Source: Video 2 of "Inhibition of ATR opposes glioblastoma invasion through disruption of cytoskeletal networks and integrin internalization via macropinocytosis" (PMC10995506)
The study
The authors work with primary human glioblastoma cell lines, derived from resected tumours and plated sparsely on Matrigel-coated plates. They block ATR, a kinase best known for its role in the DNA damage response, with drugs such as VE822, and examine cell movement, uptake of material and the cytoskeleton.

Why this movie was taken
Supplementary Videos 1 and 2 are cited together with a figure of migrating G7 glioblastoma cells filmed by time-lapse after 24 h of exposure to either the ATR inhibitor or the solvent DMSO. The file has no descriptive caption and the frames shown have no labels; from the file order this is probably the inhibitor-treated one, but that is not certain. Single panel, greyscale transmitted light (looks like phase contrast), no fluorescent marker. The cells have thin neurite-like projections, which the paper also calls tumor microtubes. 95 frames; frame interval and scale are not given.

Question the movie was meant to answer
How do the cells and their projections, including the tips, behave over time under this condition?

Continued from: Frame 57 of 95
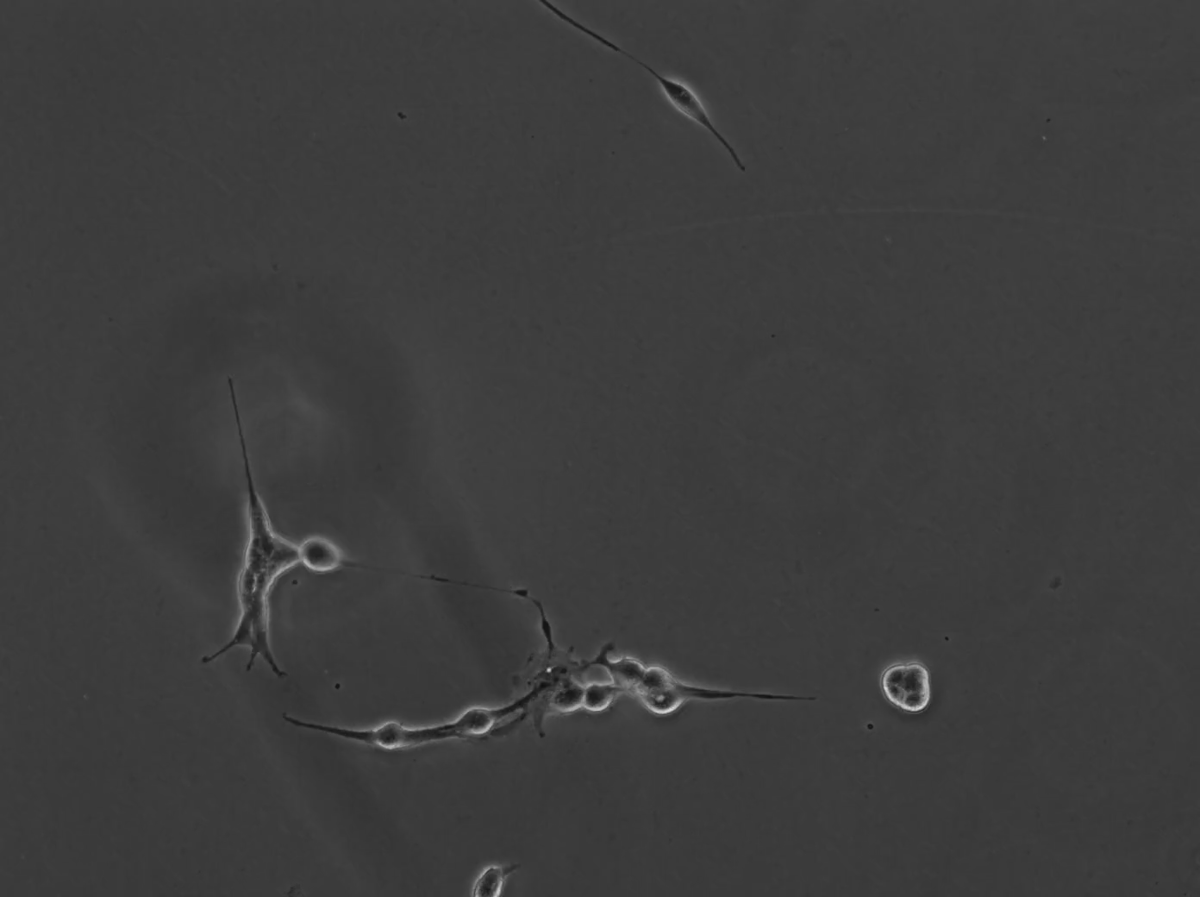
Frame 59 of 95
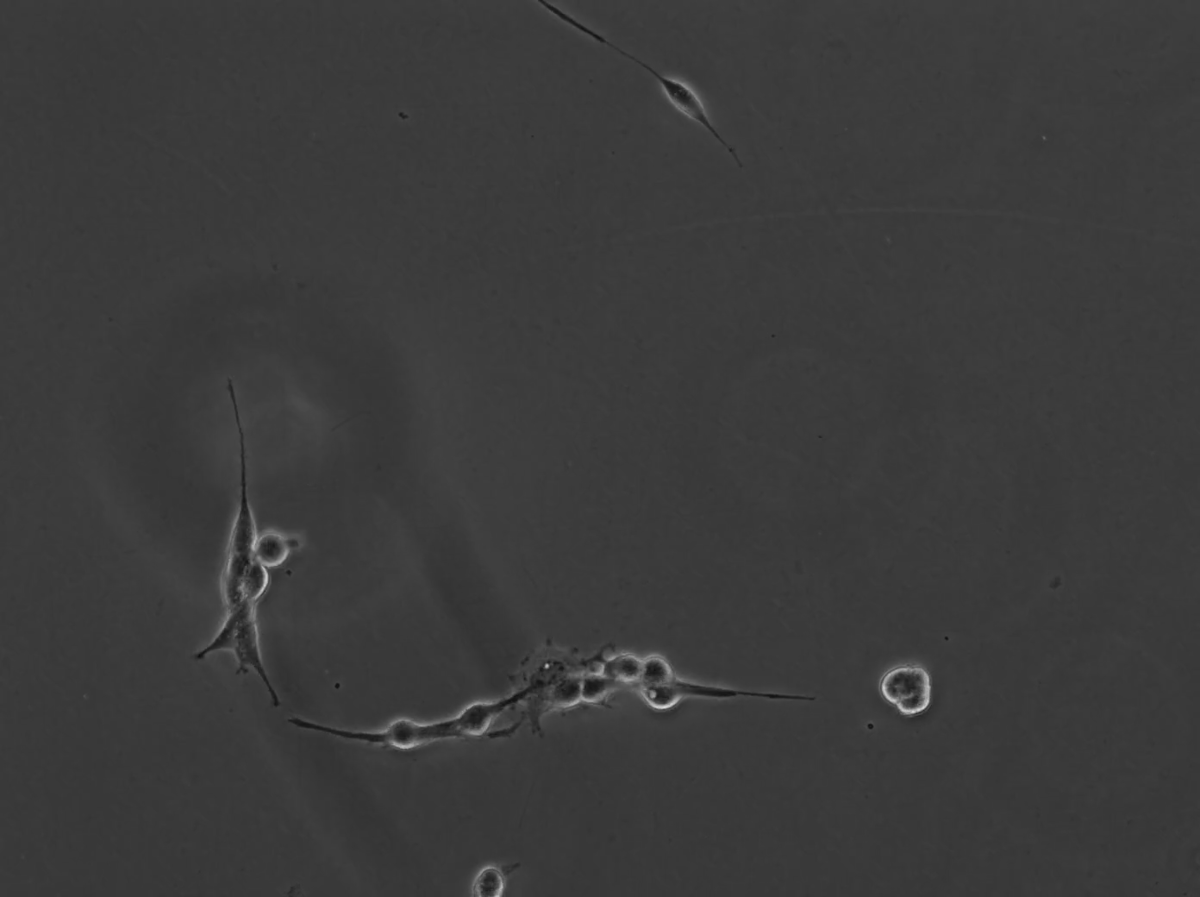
The main traveller finally cuts its link to the cluster. Its trailing process first loses the bend and pulls straight between body and hub, with the beads spaced along a barely visible thread; one frame later only a short stub remains on the body. The straightening shows that a side attachment at the bend let go first, after which the whole thread was held only at its ends. Fast elastic recoil is likely, but the thread may also have snapped and shed fragments.

Freed from that rearward pull, the rounded body moves about one body width against the pair, whose short bridge to it shortens. Unlike the lower cell, this cell moves as its rear releases, though the neighbour may be towing it.

The pair slims, and another rounded body bulges from its flank. Its upper tip holds while one lower prong extends toward the opposite arm's tip without clear contact. There the outer body slides hubward again and the tip slips back slightly. The round cell stays lobed.

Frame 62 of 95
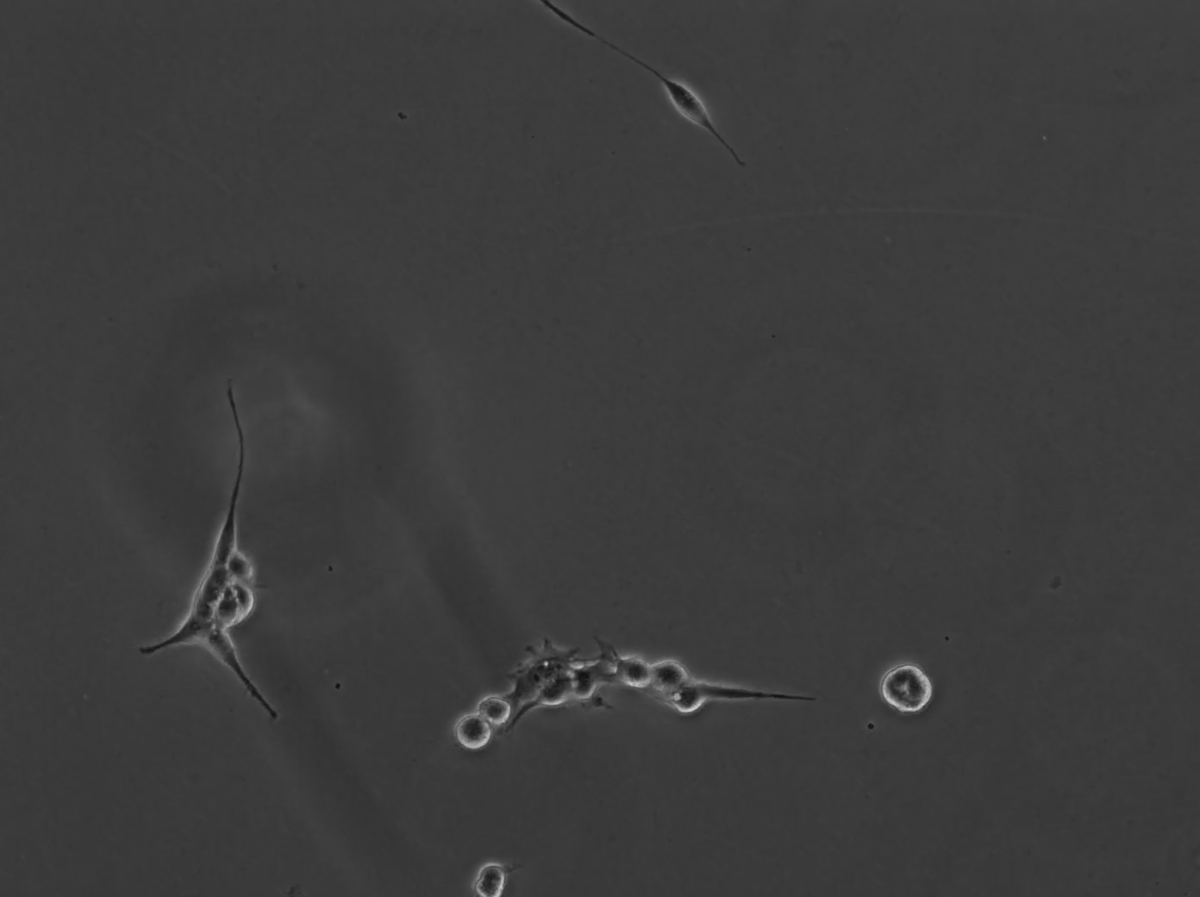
The arm opposite the round cell disappears all at once as its cells round up. Its tip holds, slips back slightly, then within one frame interval the whole projection is gone and both bodies sit rounded near the hub, the outer one having recoiled farthest and become a large, smooth, phase-bright sphere. Two causes fit: a tip adhesion failing under stored actomyosin tension, or the outer cell entering mitosis and withdrawing its process as it rounds. Human neuroepithelial cells withdraw their long process in this way when they divide (PMC5290330). The pair's nearby prong approaches to about half a body width before the tip slips; no contact is visible, so repulsion is unsupported, although very fine filopodia might be missed.

The traveller joins the pair: its rounded body merges into the flank, where two or three rounded bodies now lie, so its identity and any division there cannot be followed. The lower foot drops its middle prong, while the prong farthest from the hub grows steadily and the one facing it holds. The cell mass shifts toward the growing prong, consistent with traction.

On the arm facing the round cell, bodies creep outward behind a fixed tip, perhaps helped by release of the opposing pull. The round cell recompacts again.

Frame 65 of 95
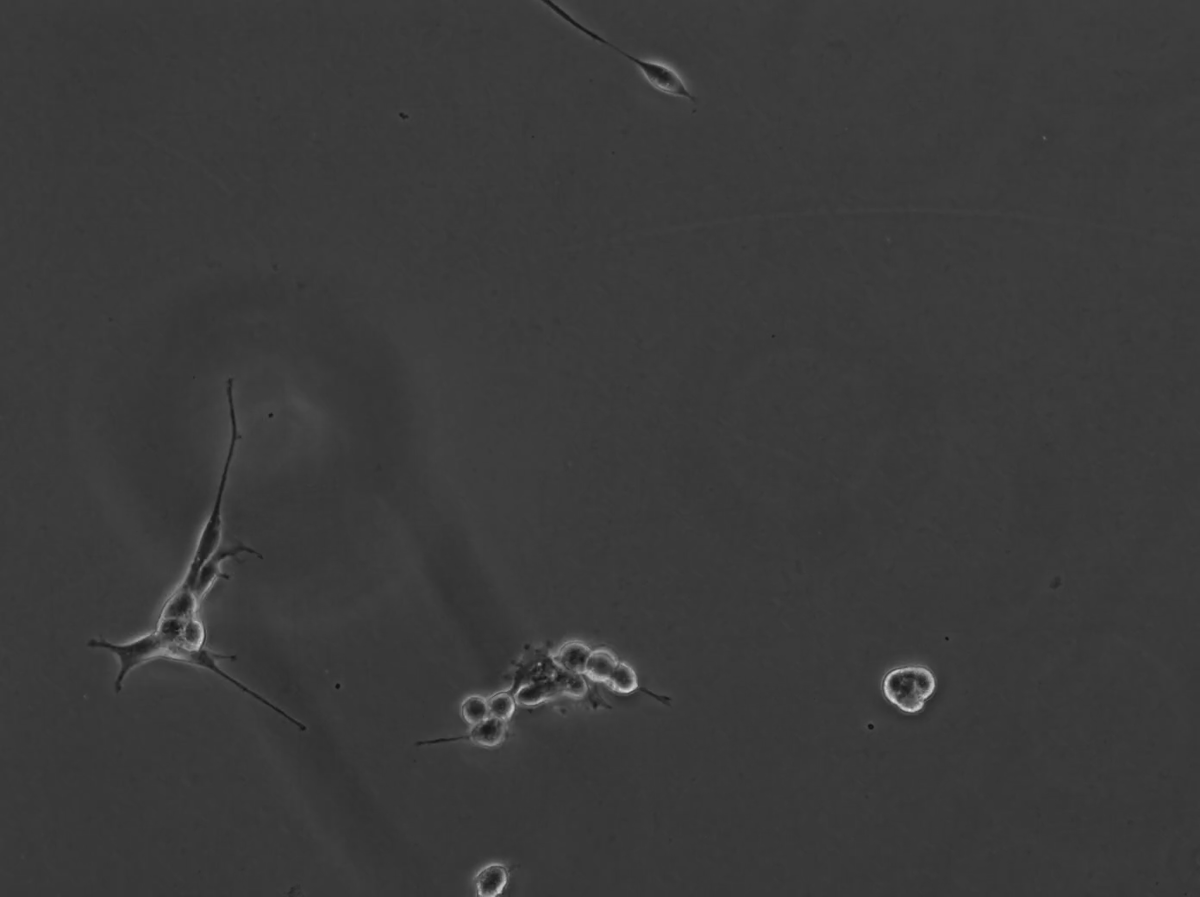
The outer cell of the collapsed arm very probably divides. Its smooth sphere holds for about two frames, then within one interval gives way to a strongly blebbing body and a smaller round one beside the unchanged neighbour; a frame later three smooth bodies sit where two had been. Blebbing followed by two smooth bodies fits mitotic exit, and makes mitotic rounding a likely reason for that arm's sudden loss. A thin process beside them lengthens, but which cell owns it is unclear.

The cluster's last long arm also fails. The projection facing the round cell shrinks to a hooked stub within one frame interval, but its bodies recoil over the next two, probably because neighbour contacts and matrix friction slow them. No clear division follows there, and a new short process soon appears, so this failure spares protrusion.

The edge cell's leading process thins, then collapses, and its body backs up along the trailing process, so its tip was not a lasting anchor.

Meanwhile the pair's mass moves into its forked lower foot as both lower arms advance and the upper one stretches from its fixed tip. A flank body, possibly the traveller, flattens and grows a branching process. This argues against general loss of adhesion. The round cell lobes again, unspread.

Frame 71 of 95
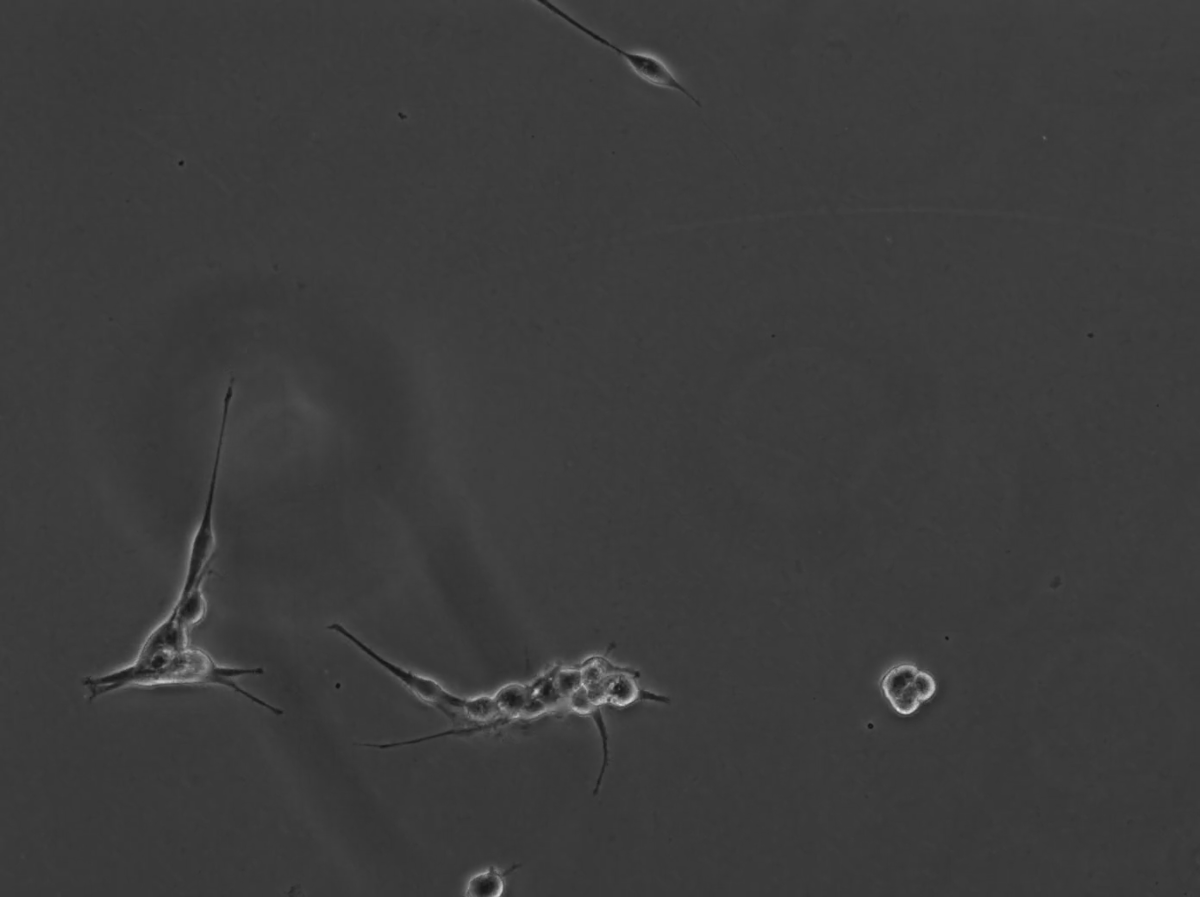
The cluster re-establishes polarity as the probable daughter cells spread again. The outermost of them first sprouts two thick processes; by the next frame one prevails and advances steadily, while its body flattens and draws out behind it. This looks like symmetry breaking after division: local actin growth probably reinforces itself in the winner, with microtubules then entering and stabilizing the shaft. In other cells, daughters respread quickly once mitotic rounding is relaxed, often along their mother's retraction fibres (PMC7614879); whether that guides this cell cannot be seen. The thin process below lengthens over about three frame intervals, then holds. Another appears on the opposite side of the hub, growing quickly then slowly, as the rounded bodies line up into a chain.

The star-shaped group tightens instead. Its arm facing the cluster shortens abruptly, then partly re-extends, and its forked foot narrows. The upper arm straightens between a fixed tip and the cell mass, suggesting a side attachment let go. The flank cell withdraws its branched process and rounds up, so its earlier spreading was temporary.

The edge cell's front process lengthens mainly because its body retreats. The round cell becomes four-lobed, then more compact; several small cells or large blebs both remain possible.

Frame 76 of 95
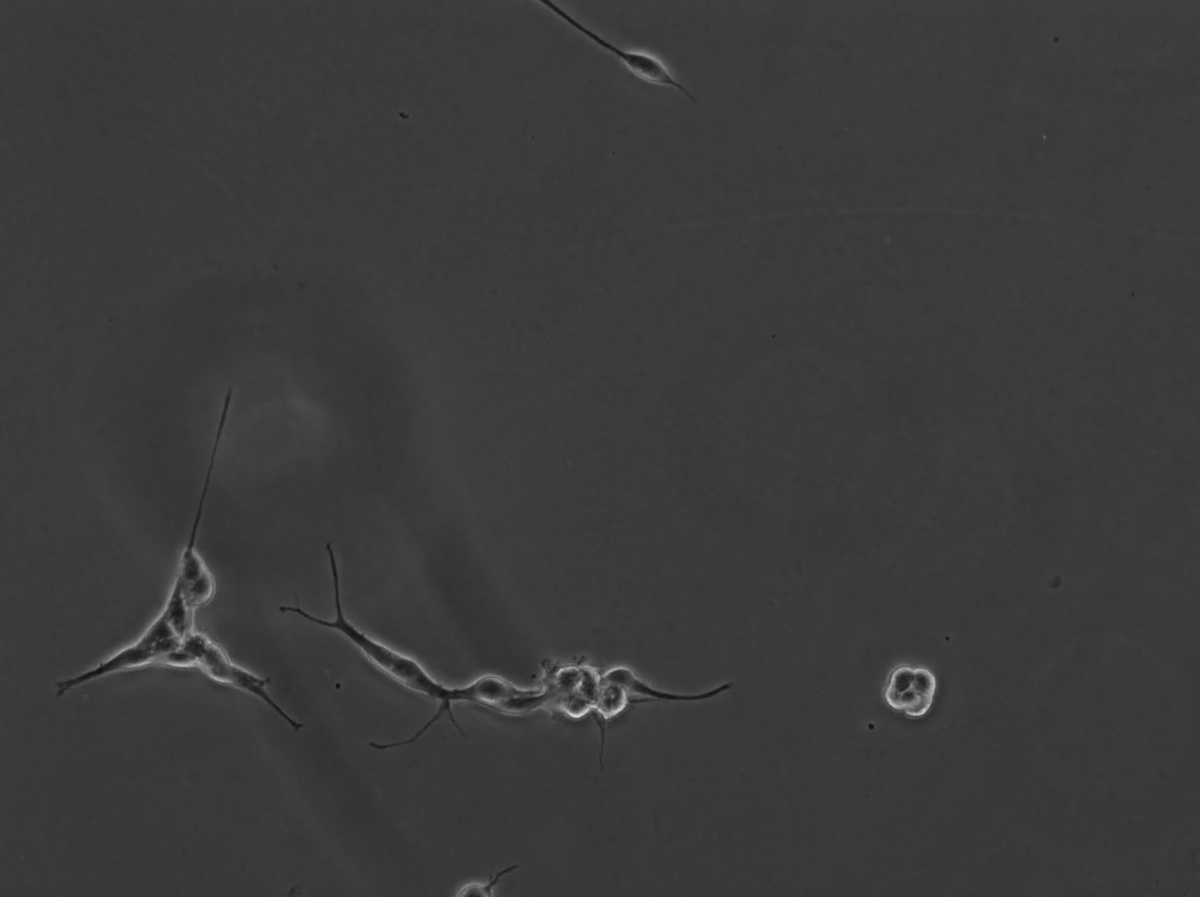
The cluster's new leader now splits its front instead of choosing one direction. Its tip broadens into a fork, then both branches lengthen steadily to similar lengths while the body elongates behind them. The "prevailing" process was therefore not a settled choice: actin growth probably divided between two sites, leaving a branch point like those in migrating interneurons. The lower process largely holds its tip as its base shifts outward and sprouts a fine twig. A rounded body follows the leader, drawing the chain out from the hub. On the hub's far side, a cell extends a process steadily toward the round cell, rebuilding opposed polarity, while the process below thins and shortens.

The star-shaped group empties its upper arm: the body there slides down into the mass, leaving a thin shaft with a nearly fixed tip. Meanwhile its two lower arms advance, each shedding or absorbing a spare prong, and a body enters the cluster-facing one.

The round cell becomes a clear four-lobed rosette, making several small adhering cells more likely than blebs, though not proven.

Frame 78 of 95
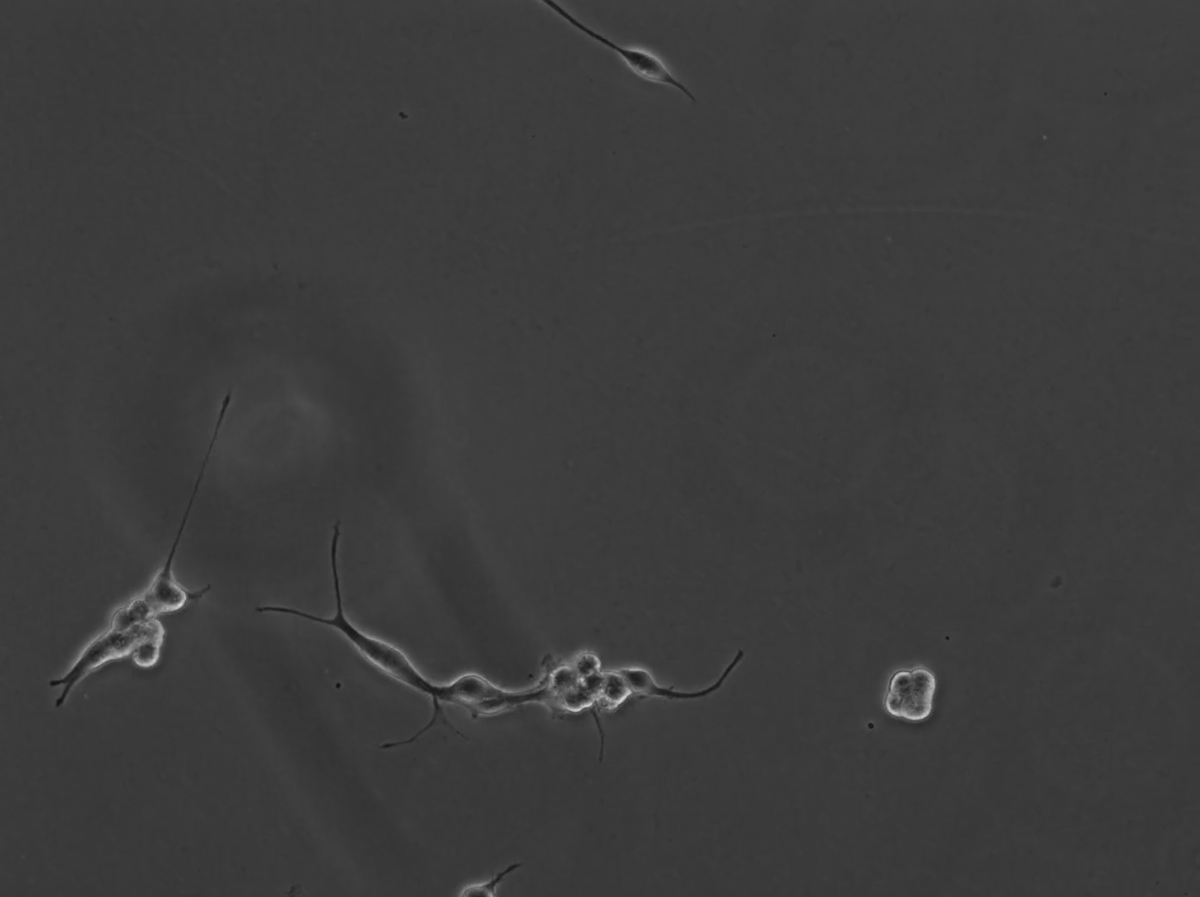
The star-shaped group loses another corner. Its cluster-facing arm, with the body that had just entered it, still holds one frame earlier, then collapses into the mass within a single frame interval, probably because a loaded adhesion failed. Tension among the remaining arms rebalances: the bodies bunch and round toward the far lower arm, whose tip stays put and splits into two short prongs. The upper arm's tip also holds, so its shaft swings and stretches passively. The upper body shows a short new side process, so protrusion continues, although this could be a remnant of the lost arm.

The cluster's leader keeps extending both branches, still without choosing one, and the base of its lower process is carried outward while that tip slips slightly back. The arm growing toward the round cell lengthens but bends sharply aside, so its earlier direction was probably coincidental rather than guided. Bodies in the hub rearrange and bulge, with division unproven. The round cell keeps its four lobes, supporting the small-cell rosette.

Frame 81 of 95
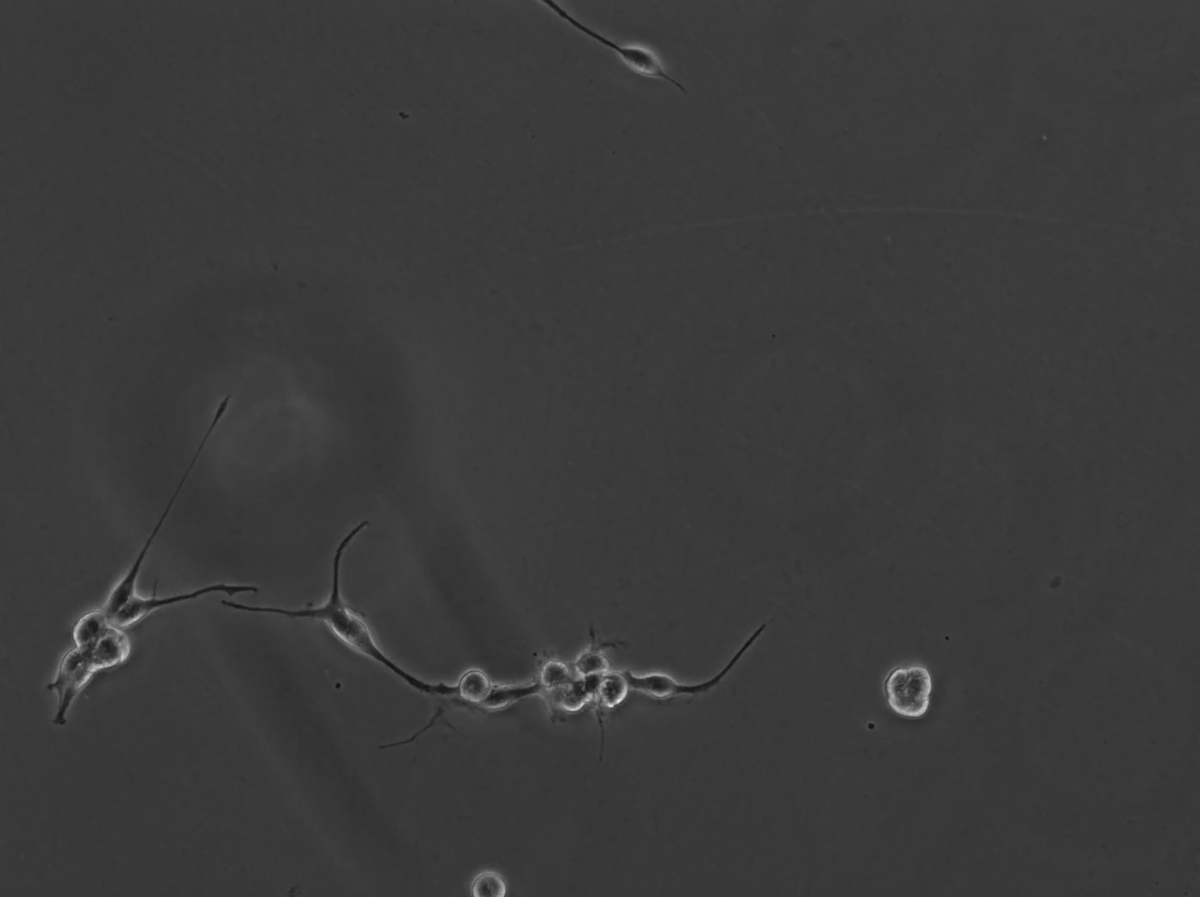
The star-shaped group rebuilds its cluster-facing arm almost at once. The upper body's short process forks, then resolves into one shaft that advances at every frame, showing that it was active growth rather than a remnant. The leader's facing branch advances more slowly, so by the end the two tips pass side by side without clear contact; attraction is possible, but they could simply share an axis. Behind the new arm, the group's bodies round and pack tighter while the upper tip holds.

The leader's body now slides up to its branch point, as in branched neuronal migration, where actomyosin probably moves the nucleus before one branch is chosen. Its other branch curves over and slightly shortens, while the lower process thins at its base behind a fixed tip. The follower rounds up, from either lost adhesion or mitotic entry.

In the hub, cells sprout fine protrusions, and the arm toward the round cell lengthens as its body follows. A cell at the lower edge shortens its process, loses it over two frame intervals and becomes a smooth phase-bright sphere, the usual shape of a cell entering mitosis. The four-lobed rosette persists.

